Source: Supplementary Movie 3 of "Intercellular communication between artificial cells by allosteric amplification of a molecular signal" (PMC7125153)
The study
The authors build giant unilamellar lipid vesicles (GUVs, no living cells) loaded with enzymes. Senders contain apyrase, which can convert added ATP to AMP. Receivers contain an enzyme cascade whose first enzyme, glycogen phosphorylase b (GPb), is allosterically activated by AMP and whose final product is NADH. Alpha-haemolysin pores let small molecules cross the membranes.

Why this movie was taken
Three populations are mixed in one chamber. Membrane dyes mark them: Senders blue (Cy5), Receivers with the full cascade red (Lissamine Rhodamine B), Receivers lacking GPb green (carboxyfluorescein). NADH fluorescence is cyan. In the matching experiment, 2.6 mM ATP and phosphate are added to start signalling; the movie legend does not restate the dose. Single-panel confocal time-lapse overlay, 18 frames; the methods give 20–40 min between images in general, but no clock is printed and the exact interval is not stated. Scale bar 50 µm.

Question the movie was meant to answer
Does NADH fluorescence change in each vesicle population over time, and if so, when and in which vesicles?

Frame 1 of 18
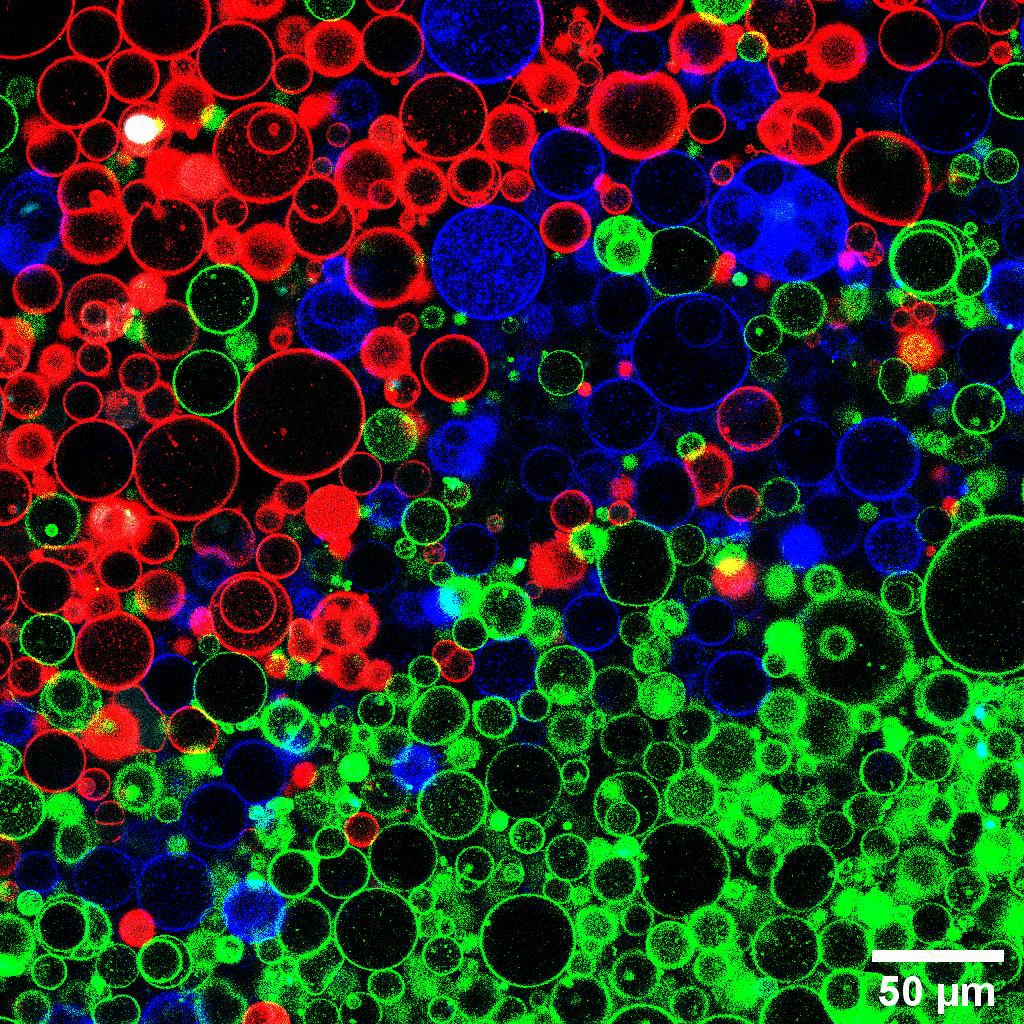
Three populations of lipid vesicles form a minimal signalling community with no living cells. Apyrase in the Senders should strip two phosphates from added ATP, and the resulting AMP can leave and enter neighbours through alpha-haemolysin pores. In full Receivers, AMP should switch on GPb, which uses phosphate to cleave glycogen into glucose-1-phosphate. Downstream enzymes, probably phosphoglucomutase and glucose-6-phosphate dehydrogenase, then reduce NAD+ to NADH. Receivers without GPb share the chamber and the AMP but lack the AMP-sensitive first step, so they test whether NADH really depends on it.

The system appears to be at rest. Most rhodamine-marked full Receivers have intact membranes around dark lumens, as do most carboxyfluorescein-marked controls, so NADH is not detectable above background. The few bright NADH-channel patches are scattered among all populations and are probably aggregates or autofluorescent debris rather than cascade output.

Cy5-marked Senders lie largely between a Receiver-rich region and a control-rich one, with some intermixing. AMP should diffuse across such distances in seconds to minutes, so pore transport and enzyme rates, more than distance, probably set the delay. The pores could also let NADH leak out, so signal in a control lumen would not by itself prove synthesis there.

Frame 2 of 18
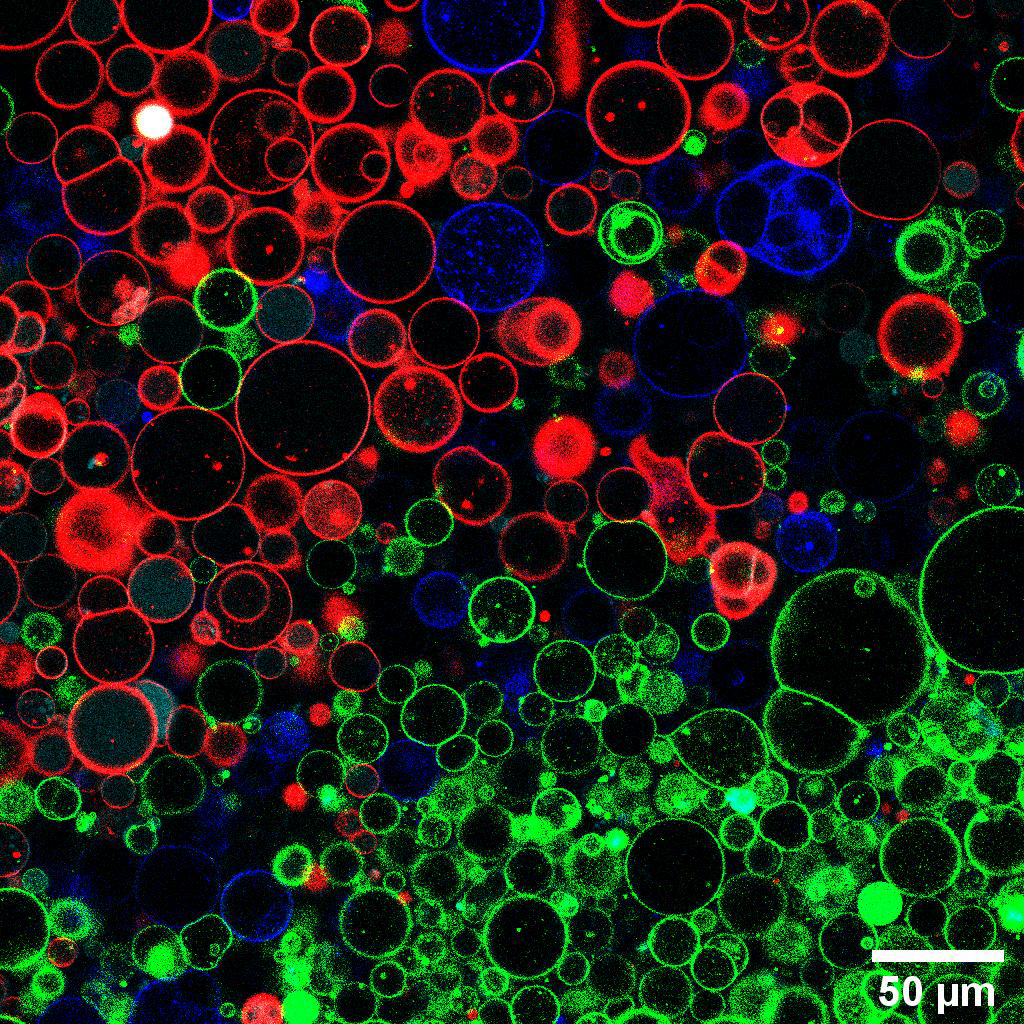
The cascade has probably begun to run in a minority of full Receivers. Several rhodamine-bounded lumens, mostly in the Receiver-rich region, now hold a faint, even NADH signal, while the controls lacking GPb and the Senders stay largely dark inside. That selectivity fits AMP switching on GPb and glycogen-derived carbon driving NAD+ reduction, rather than a general rise in background. The signal stops sharply at the membrane, so NADH is probably made faster than it escapes through the pores.

Activation is very uneven: lit Receivers sit beside dark ones, and the largest remain dark. Neighbours should see similar AMP, so the difference probably lies in how many enzymes and pores each vesicle received, with large volumes perhaps filling more slowly through their membranes.

Some Receivers shifted or left the focal plane, so I cannot trace most lit ones back to a dark state; some may have drifted in already lit. The Senders look sparser mainly because Cy5 bleaches: several large ones keep their place as faint outlines, so the AMP source has probably not been lost.

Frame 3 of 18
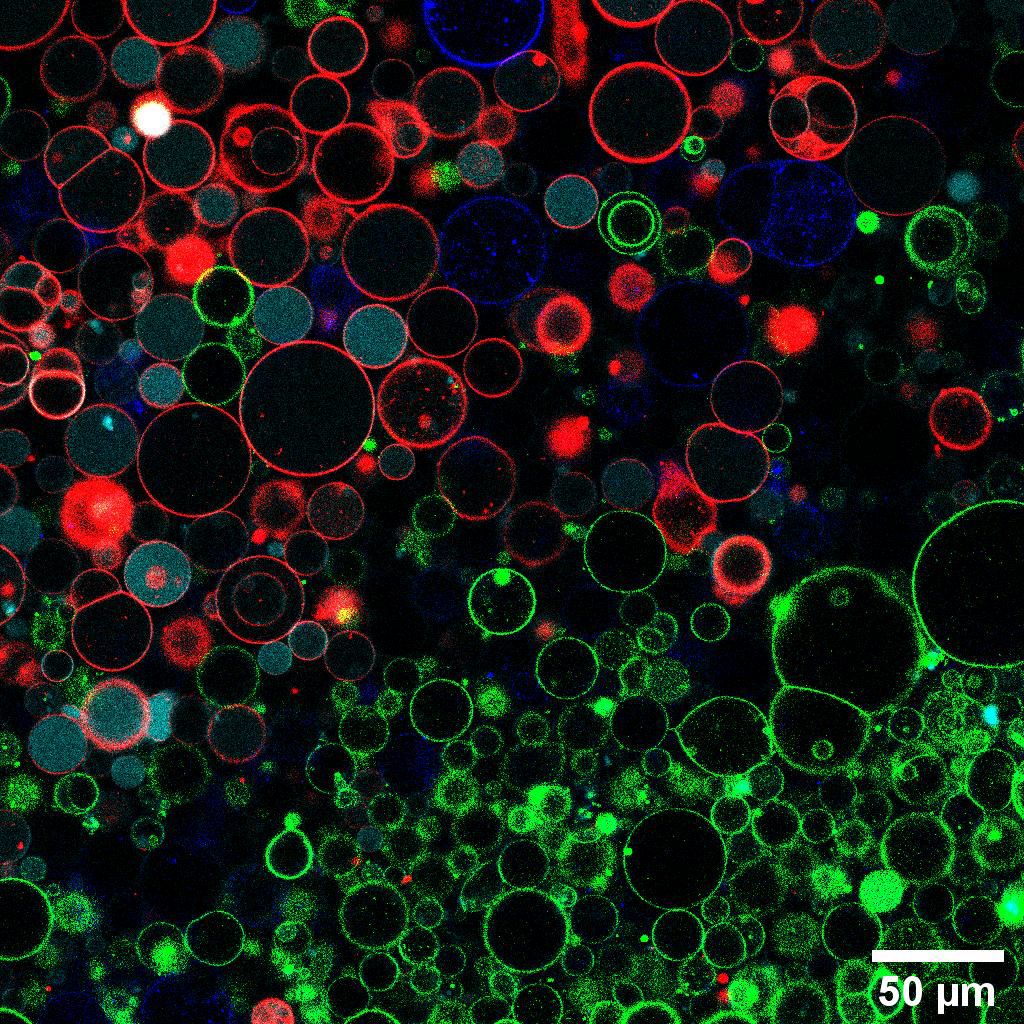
The cascade is now spreading to more full Receivers and running further in those already active, and this time individual vesicles can be followed. Beside the pair of controls wedged into the Receiver-rich region, one faintly lit Receiver has brightened, while several almost dark neighbours have filled evenly with NADH. This makes drift of already lit vesicles an insufficient explanation: NADH is accumulating inside them, as expected if AMP keeps GPb active and glycogen carbon keeps flowing.

Those two controls still have dark lumens although they sit next to lit Receivers. AMP should reach them too, so their silence supports a need for GPb and argues against much NADH spilling into neighbours. Visible Senders also remain dark inside.

The largest Receivers show at most a faint haze, consistent with slower supply through less membrane per volume. However, similar-sized neighbours also differ strongly, so uneven pore or enzyme loading probably matters as well.

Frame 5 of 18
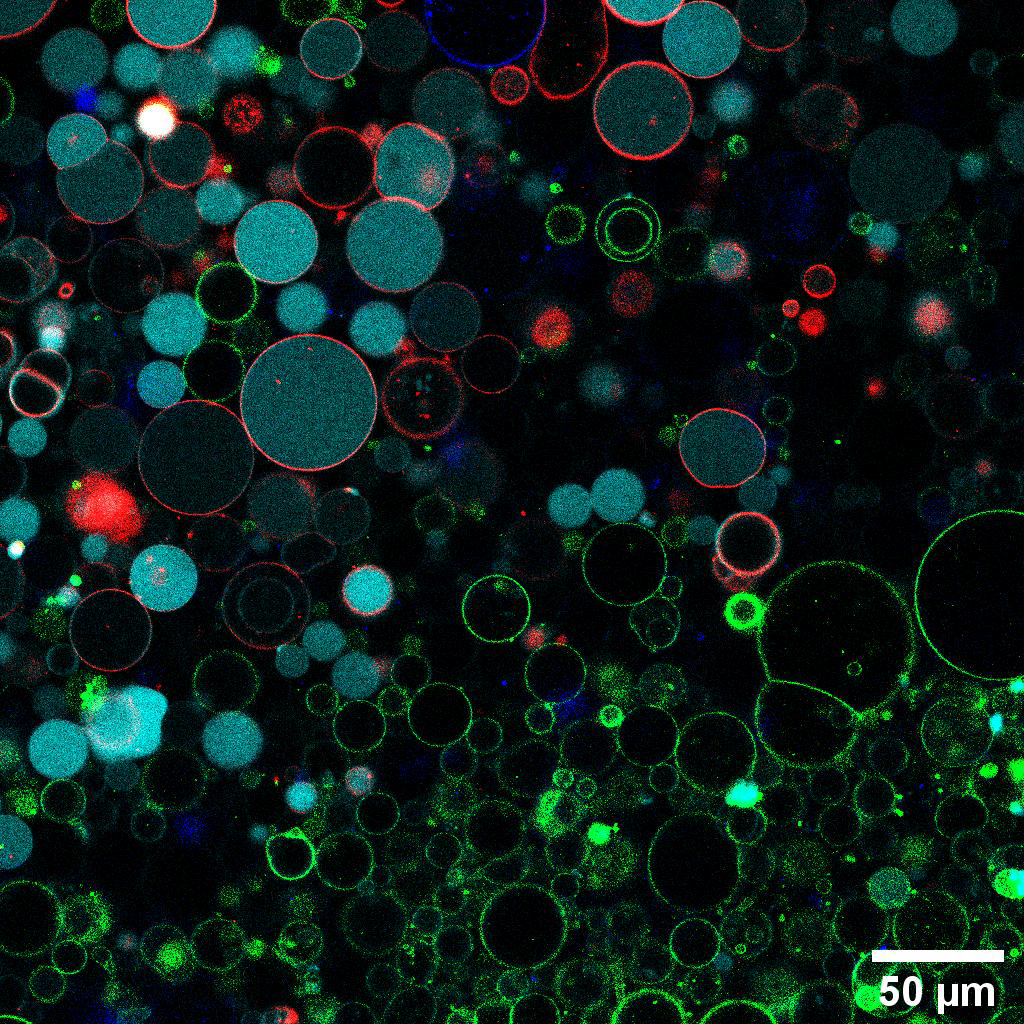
The cascade has moved from a few early responders to much of the full-Receiver population, so NADH now separates Receivers with GPb from those without. The large Receiver touching one of the two wedged controls went from almost dark to a faint haze, then filled evenly. Two sizeable neighbours nearby rose earlier and kept brightening, while the first responders gained less in the latest step, perhaps as their NAD+ or glycogen runs down.

My earlier idea that size delays activation now looks weak: this large Receiver is bright while a similarly large one touching it holds only a haze. Pore number or enzyme loading better explains this. Staggered delays followed by a steep rise could also reflect cooperative activation of GPb by AMP.

Both wedged controls and the clearly outlined Sender remain dark inside. Membrane dyes are fading, so some rimless lit vesicles cannot be assigned with certainty. One carboxyfluorescein-bearing vesicle shows a hazy NADH-channel signal of unclear origin.

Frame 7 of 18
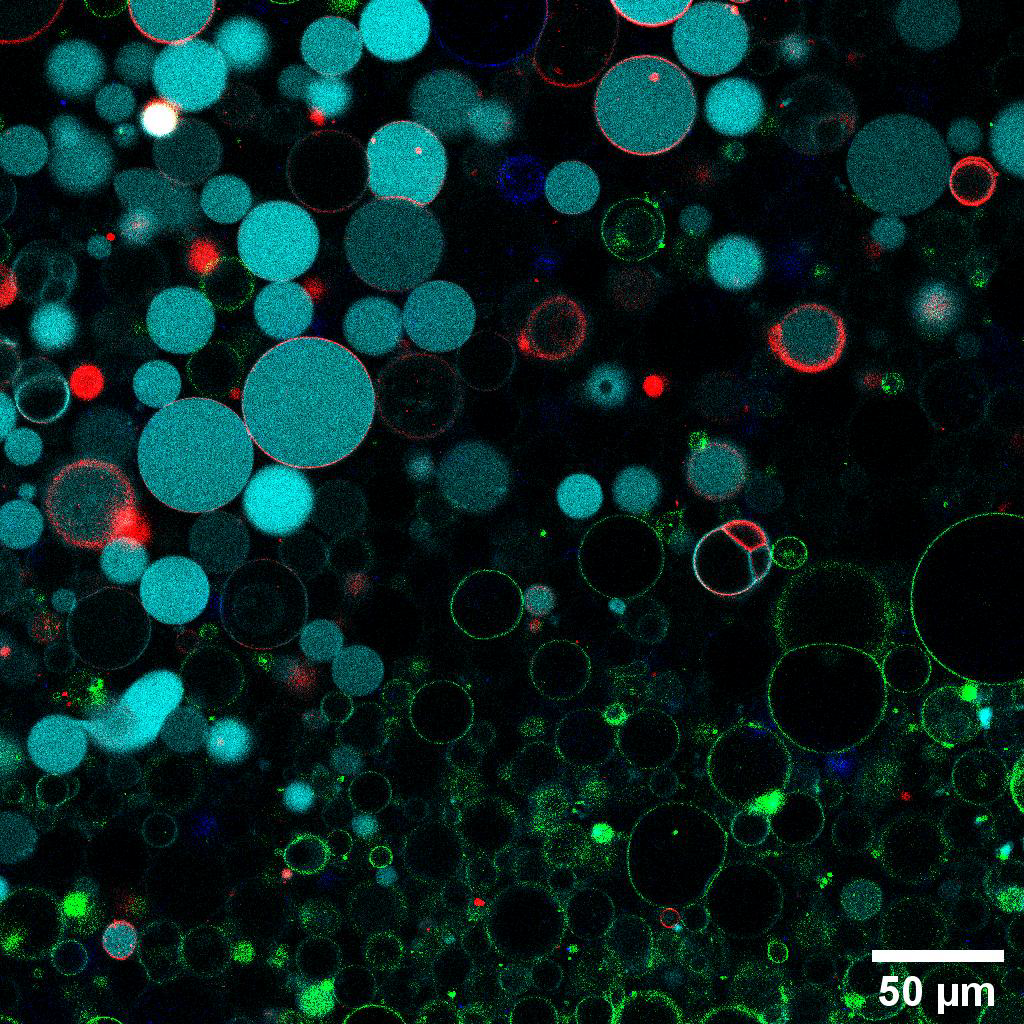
The cascade is still recruiting full Receivers, and late starters are catching up. The large hazy Receiver touching the bigger one filled over two steps and now matches it. A smaller hazy Receiver nearby and a large one across the chamber also brightened. In this pair, uneven loading seems to have set the delay more than the level reached, perhaps because NAD+ concentration was similar in both.

The bigger partner did not climb steadily: it lost about two fifths of its NADH signal in the first step, then tripled it in the next. A sizeable Receiver above the pair lost nearly half in the second step. Both kept their size, sharp boundary and fading rhodamine rim while neighbours rose, so a focal shift or replacement is unlikely. A brief opening of the membrane could have spilled NADH, as happens in osmotically stressed vesicles elsewhere (PMC4197780); the refilling shows that the bigger one kept its enzymes working.

The first responders beside the wedged controls have levelled off, so synthesis there is probably close to balance with loss. A few rhodamine-rimmed vesicles remain almost dark, probably lacking pores or enzymes. Both wedged controls, now with faded rims, and most controls elsewhere remain dark inside. As full Receivers brighten around them, the case for local, GPb-dependent NADH synthesis strengthens.

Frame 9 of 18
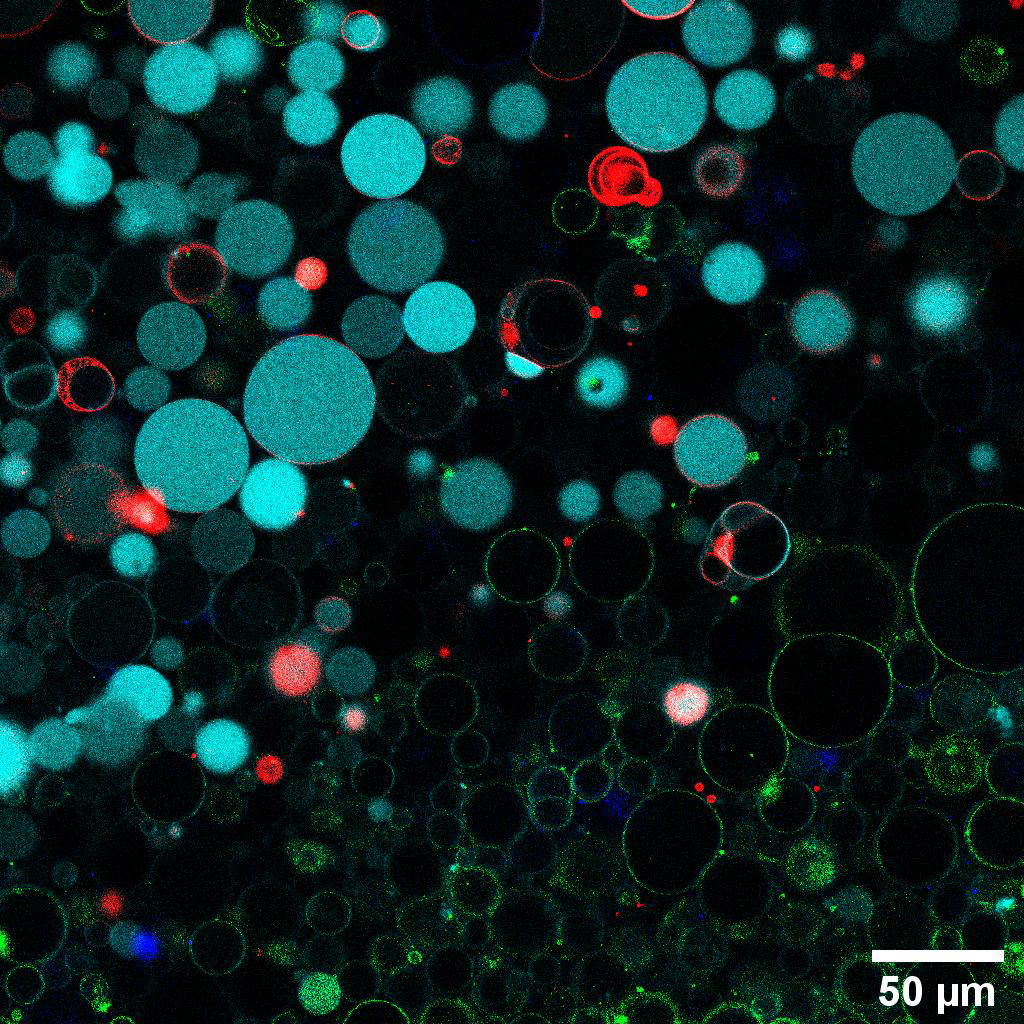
The full Receivers are no longer rising together: the late ones keep accumulating NADH while several smaller, earlier ones lose it. The large, slow Receiver across the chamber brightened over both steps. The one above the big touching pair, which had suddenly lost nearly half its NADH, held low and then regained most of it, so its cascade survived that loss. In the pair, the late starter overtook its larger partner in the first step and slipped back a little in the second, while the larger one crept up by only about a tenth. Synthesis in the larger one may be nearing balance with loss.

Beside the pair, two touching Receivers diverged, one brightening while its still sharply bounded partner dimmed twice. Uniform bleaching or a focus shift cannot easily explain that. In the dimming vesicles, NADH escape through pores probably now outpaces synthesis, perhaps as glycogen or NAD+ runs low. The bright Receiver above the wedged controls also appears much dimmer, but it shifted, so replacement is possible. The earlier idea that initial NAD+ sets a common level now looks too simple.

The wedged controls have largely left focus, ending that local test, but clearly outlined controls elsewhere remain dark inside, so any escaping NADH is not building up visibly in them.

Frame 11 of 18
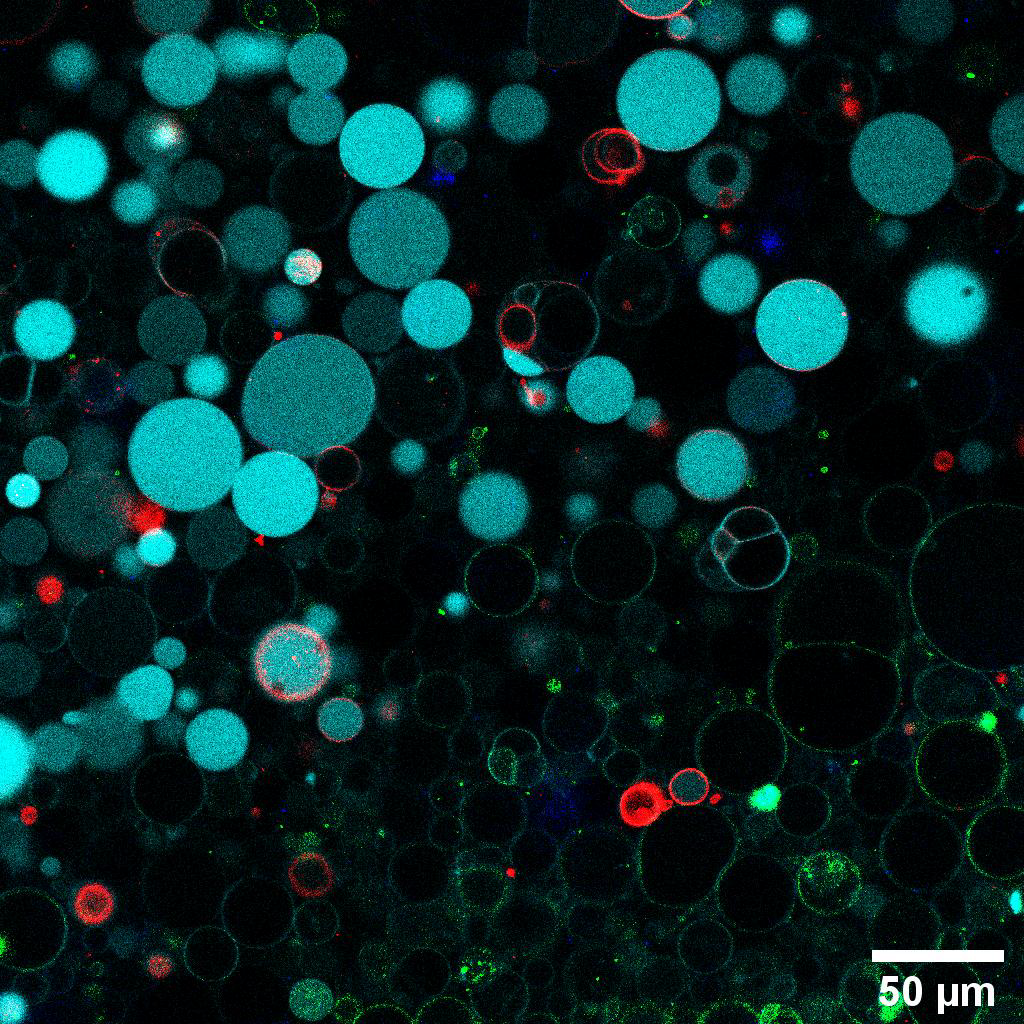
The full Receivers are now ageing on separate schedules, each with its own balance between making and losing NADH. The large touching pair shows this best: the late starter, already ahead, gains about a fifth in the first step and then levels off, while its larger partner loses about a fifth over the two steps. The larger one was therefore at its turning point rather than settling into a lasting balance. The Receiver near the top and one near the septated, dark vesicle also gain, while several smaller ones left of the pair fade further. Across the chamber as a whole, NADH has stopped rising and is at about its highest.

Opposite trends across one shared contact argue against bleaching or falling AMP throughout the chamber as the only cause. Faders probably have depleted glycogen or NAD+, or more pores, so escape outpaces synthesis.

Compartments within single assemblies stay distinct too. A lens-shaped compartment remains bright against a large dark one, and another Receiver holds NADH around a dark inner vesicle, so bilayers there probably lack enough pores to equalise it.

Clearly outlined controls remain dark. Some newly bright rhodamine-rimmed lumens probably entered focus rather than switched on.

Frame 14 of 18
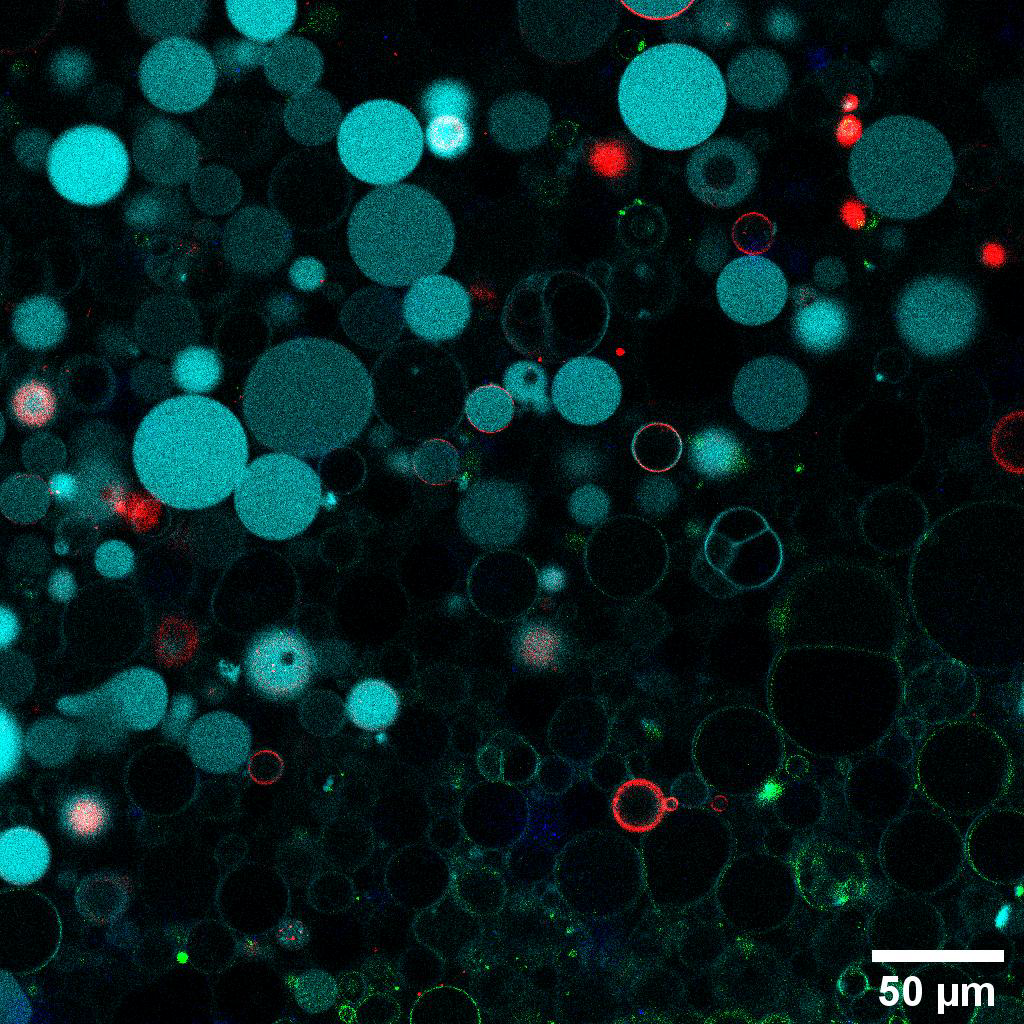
The full Receivers have mostly passed from net NADH production to net loss, with only a few stragglers still filling. The larger partner in the big touching pair keeps dimming. Its late-starting partner has stopped rising and slipped slightly, while the smaller vesicle below it has faded clearly. The large, slow Receiver across the chamber has also turned from gain to loss, whereas the one near the top largely holds its level. A moderately lit Receiver above the septated vesicle still gains slowly, so the signal and substrates have not failed everywhere.

A bright newcomer that settled beside the large compartmented vesicle lost NADH signal at each step while its rhodamine rim weakened. I earlier dismissed bleaching too firmly: opposite trends exclude it as the sole cause, but it could add to pore leakage, with the outcome set by each vesicle's remaining synthesis.

Clearly outlined controls remain dark inside. The bright lens-shaped compartment has disappeared without visibly lighting its host, probably by leaving focus.

